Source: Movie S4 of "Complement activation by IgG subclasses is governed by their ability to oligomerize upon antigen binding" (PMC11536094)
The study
The authors compare the four human IgG antibody subclasses, which differ most in the hinge linking the Fab arms to the Fc domain. They use high-speed atomic force microscopy (HS-AFM), quartz crystal microbalance binding measurements and lysis assays to study how antigen-bound IgG assembles on membranes and engages complement.

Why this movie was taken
It is a zoomed-in, higher-resolution recording of one IgG3 assembly, which the authors identify as a hexamer. The antibody is an anti-DNP IgG3 without Fc mutations, bound to a cell-free supported lipid bilayer containing DNP-labelled lipids as antigen. There is no fluorescent label: colour is height, from dark (0 nm, low) to bright (15 nm, high). Single panel, 100 x 100 nm (100 x 100 pixel scan), 2 s per frame, 11 frames; no clock or scale bar is visible in the first and last frames. The tip scans the image line by line, so each frame is not an instantaneous snapshot.

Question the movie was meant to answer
What are the shape and height profile of a membrane-bound IgG3 assembly, and does its structure change over time?

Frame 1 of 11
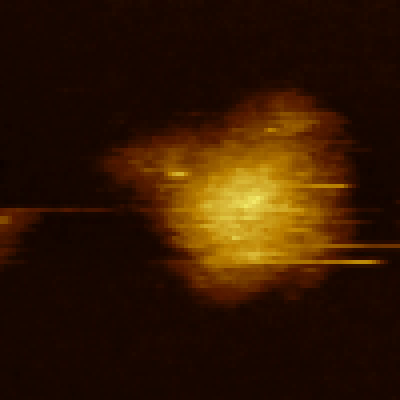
The antibodies filmed here are human IgG3 molecules, bound through their Fab arms to DNP on lipids in a supported bilayer. Each has two antigen-binding Fabs joined to an Fc by IgG3's unusually long, flexible hinge. From other work, IgGs gathered on antigen can associate through their Fc domains, ideally into a hexameric ring that offers C1q six binding sites and so starts the classical complement cascade. No complement protein is described here, so the movie probes the antibody platform itself: its shape, its height and how much it moves.

One assembly already sits on the membrane. Its centre rises high, towards the upper part of the 15 nm scale, and slopes into a lower, uneven skirt with lobes, roughly 55-65 nm across. This fits Fc domains clustered and lifted above the bilayer, with Fabs splayed outward to hold antigen, although tip width broadens the outline and I cannot count six subunits or see a ring. Brief single-line streaks at the flank probably come from mobile Fabs or loosely held IgG flicking under the tip, though tip instability could also cause them. Another raised object, perhaps a neighbouring IgG, lies at the field's edge, while the surrounding bilayer is flat and bare. One frame cannot show whether the assembly is stable.

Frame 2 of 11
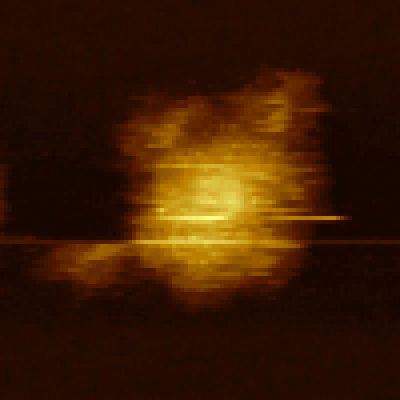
The IgG3 assembly keeps its tall core over these 2 s while its lower periphery rearranges, as expected if clustered Fc domains are held together and the Fabs around them, on long hinges, move more freely. Two lobes on the upper flank now stand apart with a lower gap between them, and the one that reached furthest out has drawn in closer to the core. These are probably Fab arms or single IgGs changing position, though lobe shapes scanned line by line could be distorted by motion. I still see no ring or six countable subunits.

The whole assembly sits about 8 nm from its earlier position; on featureless bilayer, lateral diffusion cannot be separated from stage drift.

A low, elongated protrusion now touches its lower flank. The neighbour at the field's edge ends abruptly at the scan line where this appears, so a loosely bound IgG probably hopped next to the assembly mid-scan. A swung-out arm is the alternative, and contact alone does not show it has joined.

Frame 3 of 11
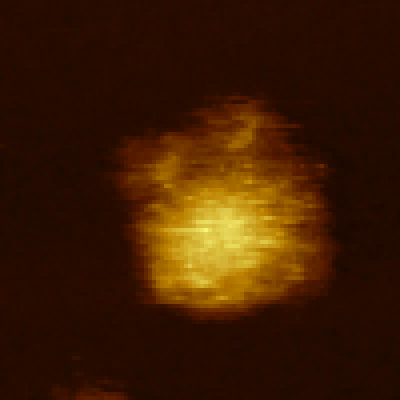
The loosely bound neighbour did not join the IgG3 assembly: the flank it touched is clear again, the assembly has not gained footprint, and a low object now lies about 30 nm away at the field's edge. This is probably the same IgG moving on across the bilayer, which weakens the swung-out-arm explanation, although 2 s gaps cannot prove identity. Contact alone was evidently not enough for stable incorporation.

The assembly itself persists at an unchanged height of about 11 nm above the bilayer. Its high region is no larger than before, but it now extends toward the flank the visitor left, where the edge is steeper. Fc domains may have shifted or tilted on their flexible hinges, but motion during the line-by-line scan could also compress that side. The two lobes on the opposite flank remain recognisable. One moved with the core, while the other swung about 10 nm toward it, narrowing their gap from about 26 to 19 nm, consistent with flexible Fabs or peripheral IgGs around a cohesive core. The core shifted about 8 nm overall, and drift remains possible.

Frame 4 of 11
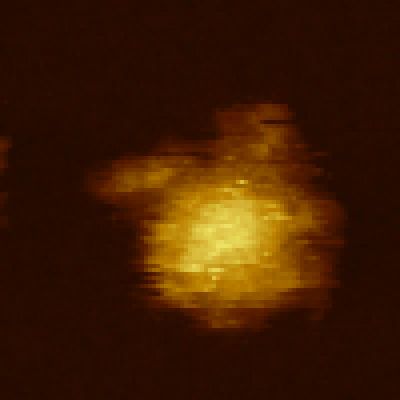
The IgG3 assembly's outer parts swing outward while its tall core barely moves, so this rearrangement is internal and cannot be put down to stage drift. The core shifts by only 1-2 nm, yet the two peripheral lobes separate from roughly 20 to 27 nm, reversing the narrowing seen in the last frame. One lobe now reaches out as a low, elongated arm about 5-6 nm tall. These are probably Fab arms, or whole IgGs at the rim, pivoting on IgG3's long hinge or letting go of one DNP-lipid and binding another nearby, while Fc contacts hold the centre together.

The other lobe drops to bilayer height for part of a single scan line, about 20 ms, as if it briefly moved aside, though a tip glitch could do the same. The steep lower flank has softened into a low, ragged fringe, so its earlier steepness was a passing arrangement or scan distortion.

The low neighbour has left its previous spot, and a low object appears at another edge; whether it is the same IgG is unclear.

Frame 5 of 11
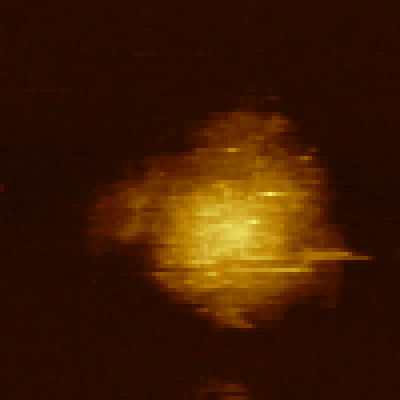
One of the IgG3 assembly's peripheral arms pivots around a core that stays put, which supports the idea of flexible outer parts tethered to a cohesive centre. The low arm swings about 10 nm along the flank, away from the other lobe, yet stays roughly 25 nm from the peak, so it probably turned on its hinge or traded one DNP-lipid for another nearby without letting go of the assembly. It now looks broader and less defined, and low material fills part of the gap it left, perhaps because Fabs moved while the tip was crossing them.

The tall core shifts by no more than 1-2 nm. Its highest plateau looks slightly smaller, too little to call Fc rearrangement. On the opposite flank, streaks a line or two thick reach several nanometres past the edge, consistent with a briefly displaced Fab or with tip dragging.

The low object at the earlier edge is nearly gone and another appears elsewhere, so nearby IgG, if that is what these are, remains mobile and unincorporated.

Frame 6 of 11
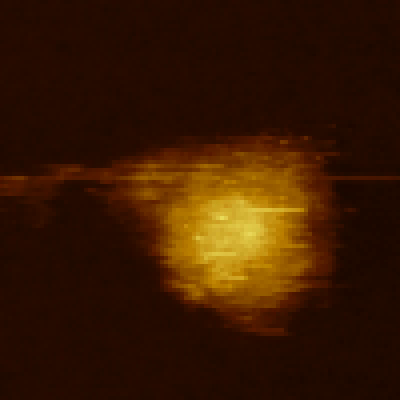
The IgG3 assembly's mobile arm swings back, so its outer parts seem to explore a range of positions rather than progressively opening or coming apart. The arm retraces about 9 nm along the flank, reversing the last step, yet stays roughly 25-27 nm from the peak, as expected for a Fab or rim IgG pivoting on a tether. The other lobe no longer stands out: its flank has drawn in by about 5 nm, leaving a nearly straight edge. It probably folded toward the core or rebound antigen closer in, rather than leaving, though I cannot exclude loss of a loosely held IgG.

The core shifts only about 2 nm and keeps its height, with a slightly broader plateau.

A low strand several scan lines thick links the arm to material at the field's edge, perhaps a passing IgG making contact. One of those lines is raised even over bare bilayer, so a tip disturbance contributes and binding is not shown. The low object seen at another edge last time is gone.

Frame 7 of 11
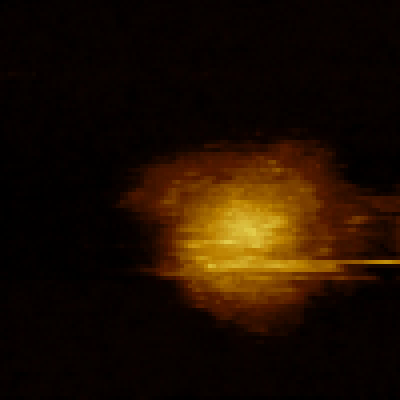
The IgG3 assembly's core persists while low material appears on a flank that was bare 2 s earlier, probably a passing IgG making contact or a rim arm swinging out. This material reaches about 15 nm past the old edge, with a small raised spot nearly 30 nm from the peak, and faintly continues to the field's edge, which favours a visitor. It largely ends at a scan line that is raised right out over bare bilayer, so the tip may have displaced it; incorporation is not shown.

On the opposite side, the strand to the field's edge has gone, so that contact, if real, was also brief. The arm there is lower and blunter but still attached.

The peak moves no more than about 3 nm. The whole height scale shifts down here, bilayer included, which makes the plateau look smaller. Measured from the bilayer, the core is about 12 nm high, roughly 1 nm taller than before, so the Fc cluster has not sunk. No ring is resolved.

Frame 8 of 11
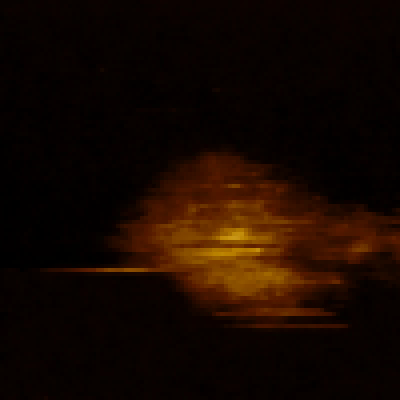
The IgG3 assembly's core sinks for the first time: its peak falls from about 12 to 8.6 nm above the bilayer, and the tall plateau shrinks to a small peak and a separate band, with a broader, lower patch beside them. The Fc domains may have tilted, sunk toward the membrane on their hinges or loosened their contacts. The bilayer level is unchanged, so a height offset does not explain the drop. Harder tip contact still could, by pressing a tall, soft core down, although the visitor's raised spot stays about 5 nm tall. The dip separating peak and band is only a line or two thick, so Fc motion or tip disturbance during scanning could break up a still-connected core. I would not call this disassembly or separate subunits.

The outer parts move too. The far upper lobe has drawn in, while the opposite arm appears about 10 nm further along its flank. That arm ends at a line raised far over bare bilayer, probably a tip disturbance.

The low material on the visitor's flank persists, its raised spot shifted roughly 7 nm, so this contact outlasts earlier ones. Whether it is a retained IgG or an extended arm is unresolved.

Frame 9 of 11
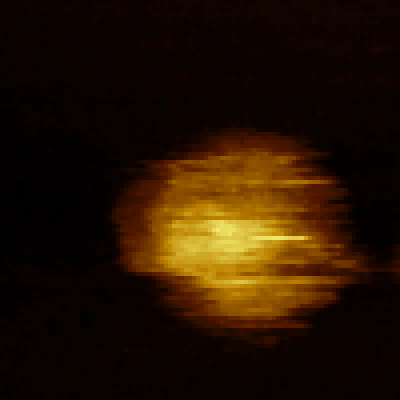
The IgG3 assembly regains its tall core within one frame, so the last frame's sunken, split appearance was reversible, or partly a scan artefact, and not the start of disassembly. The high plateau is continuous again and broader, while its peak stays within about 2 nm of its earlier place. The core gains about 4.5 nm, to roughly 13 nm above the bilayer, while the bilayer itself rises only about 0.2 nm, so the recovery is not a height offset. Fc domains probably rose or tilted back on their long hinges while staying in contact, unless the tip had pressed them down and has now eased off.

The outer parts fill out too: the upper flanks are higher and reach about 5-10 nm further, giving a rounder outline about 50-57 nm across. Fabs or rim IgGs may have spread, though a change in the tip could also broaden it.

Most of the low material on the visitor's flank is gone, leaving a small patch at the field's edge and a faint one-line link. The visitor probably moved off, but its merging into the fuller rim cannot be excluded. No ring or six subunits are resolved.

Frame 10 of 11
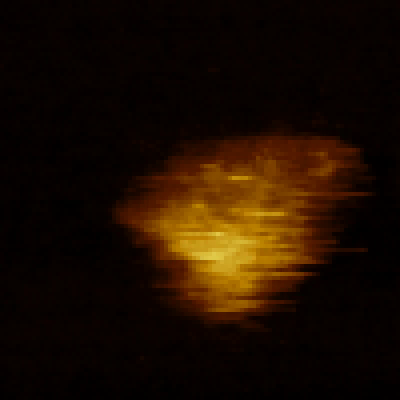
The IgG3 assembly loses its fuller, rounder outline and becomes wedge-shaped, as its periphery extends on one side and draws in on others around a core that stays connected. The upper flank nearer the visitor's side spreads about 8 nm outward as a low shelf carrying a small hooked bump over 30 nm from the peak. Below it the rim retracts by roughly 5-10 nm, and the lower flank opposite draws in similarly. Opposing movements like these cannot be uniform drift, so Fabs or rim IgGs probably swung on their hinges or exchanged DNP-lipids, though motion during scanning could skew the outline.

The high region is smaller, slightly lower and a few nanometres nearer the lower flank, perhaps because Fc domains tilted, but this is still well short of disassembly.

The patch and faint link at the field's edge have gone. The new bump could be that visitor, rebound, or an extended Fab; its shape alone cannot decide. The fuller rim was therefore a passing state, not lasting growth.

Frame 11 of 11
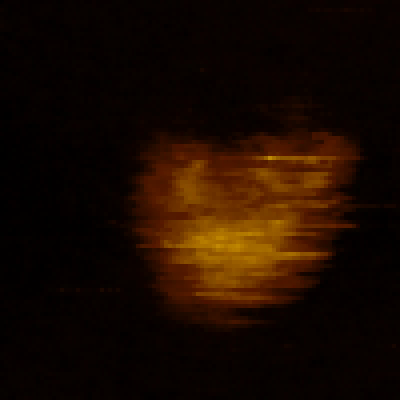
The IgG3 assembly opens into two peripheral lobes while its core sinks but stays connected, so the wedge shape was another passing arrangement. The upper flank that had sloped inward spreads about 8-9 nm outward and carries a raised patch, separated by a shallow notch from the lobe opposite, roughly 30 nm away. That spacing recalls the two lobes seen early on, and probably reflects Fabs or rim IgGs returning to similar positions, though I cannot trace the same molecules. The bump on the far lobe persists, shifted about 4 nm, so whatever forms it held on for this interval.

The core falls from about 11.4 to 9 nm above the bilayer, with its peak within about 5 nm of its last position. Neither the bilayer nor the lobes get lower, so this is not a height offset. Fc domains may have tilted or sunk on their hinges as the Fabs spread, as possibly in frame 8, but harder tip contact could press a tall core down too. The movie ends before any recovery. Across about 20 s the assembly fluctuates in shape and height without falling apart; these frames alone do not resolve a ring or six subunits.

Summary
IgG3 molecules hold DNP-lipids through their Fabs and can gather by Fc contacts into a platform for C1q. C1q binding is known from other work, and no complement is described here. One assembly, about 50-55 nm in mean diameter and up to about 65 nm with its arms, persists throughout, its tall core probably clustered Fc domains and its lower rim probably Fabs or loosely held IgGs. From 0 to 4 s the assembly shifts about 8 nm per frame. Drift is the simpler reading, because two assemblies in the study's wider IgG3 movie shift in parallel by about 20 nm in one frame. A probable neighbouring IgG touches the assembly and leaves. From 4 to 10 s the core holds nearly still while a peripheral arm swings about 10 nm out and back, so the rim moves relative to the core. Low material touches the opposite flank at 12-14 s. The core sinks and looks split at 14 s, then is tall and continuous at 16 s within a rounder outline. By 18 s the outline is wedge-shaped, and by 20 s it has two lobes and a sunken core. The assembly never falls apart. Such persistence fits slow IgG3 Fc-Fc dissociation, about 0.07 per second for a single contact in other work (PMC12257888).

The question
The movie answers this partly. The shape is a tall central mound with a lower, irregular, lobed rim (frames 1, 4, 6), broadened by the tip. Above the local bilayer the core stands about 11-12 nm high in frames 1-7, then 8.6, 13, 11.4 and 9 nm in frames 8-11; the arms are about 5-6 nm tall, like single IgG3s in the wider movies. These values assume a linear colour scale. Cryo-electron tomography put IgG3 platforms about 22 nm above liposomes over clustered Fabs, and its authors note that binding widely spaced antigens would lower the platform (PMC10328927). The lower core here fits widely splayed Fabs, though tip pressure could also flatten it.

The structure does change: the arm moves around a nearly fixed core in frames 4-6, and the outline is remodelled in frames 9-11. The core's apparent height also changes in frames 8-11, by up to about 4.5 nm between frames, while the bilayer level moves by 0.3 nm or less, so an offset does not explain it. Whether the molecules or the tip force caused it is open. No ring or six subunits are resolved, so hexamer identity rests on the authors' other evidence.

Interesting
1. The core may sink and recover (frames 8-9, then low again in 11). Fc domains could tilt on the long hinge, or be lowered as Fabs spread, intermittently changing C1q access. In the study's wider movies, IgG3 assemblies change by no more than about 1.5 nm between frames, so these jumps are unusual. Confidence is low, since a change in tip force could press down a tall core while sparing the rim. Test: measure height against local bilayer at several forces, with short-hinge IgG3 and a rigid height standard.

2. Probable IgGs touch the assembly without clearly joining (frames 2-3, 6-7). A completed assembly may have no free Fc interface, or the visitor may be held by both Fabs; in other work, bivalently bound IgGs did not oligomerise laterally because of steric constraints (PMC12257888). Confidence is low to moderate, because objects are not traceable and the tip may displace them. Test: track labelled IgG3 around assemblies, comparing Fc-contact-enhancing and -blocking mutants, and monovalent with bivalent IgG3.

3. Two lobes about 20-30 nm apart recur on the same flank (frames 2-4, 11). This may reflect preferred Fab positions or an unevenly occupied, open side. Confidence is low, as scan direction or tip shape could favour one flank. Test: rotate the scan, scan faster, and compare many assemblies.

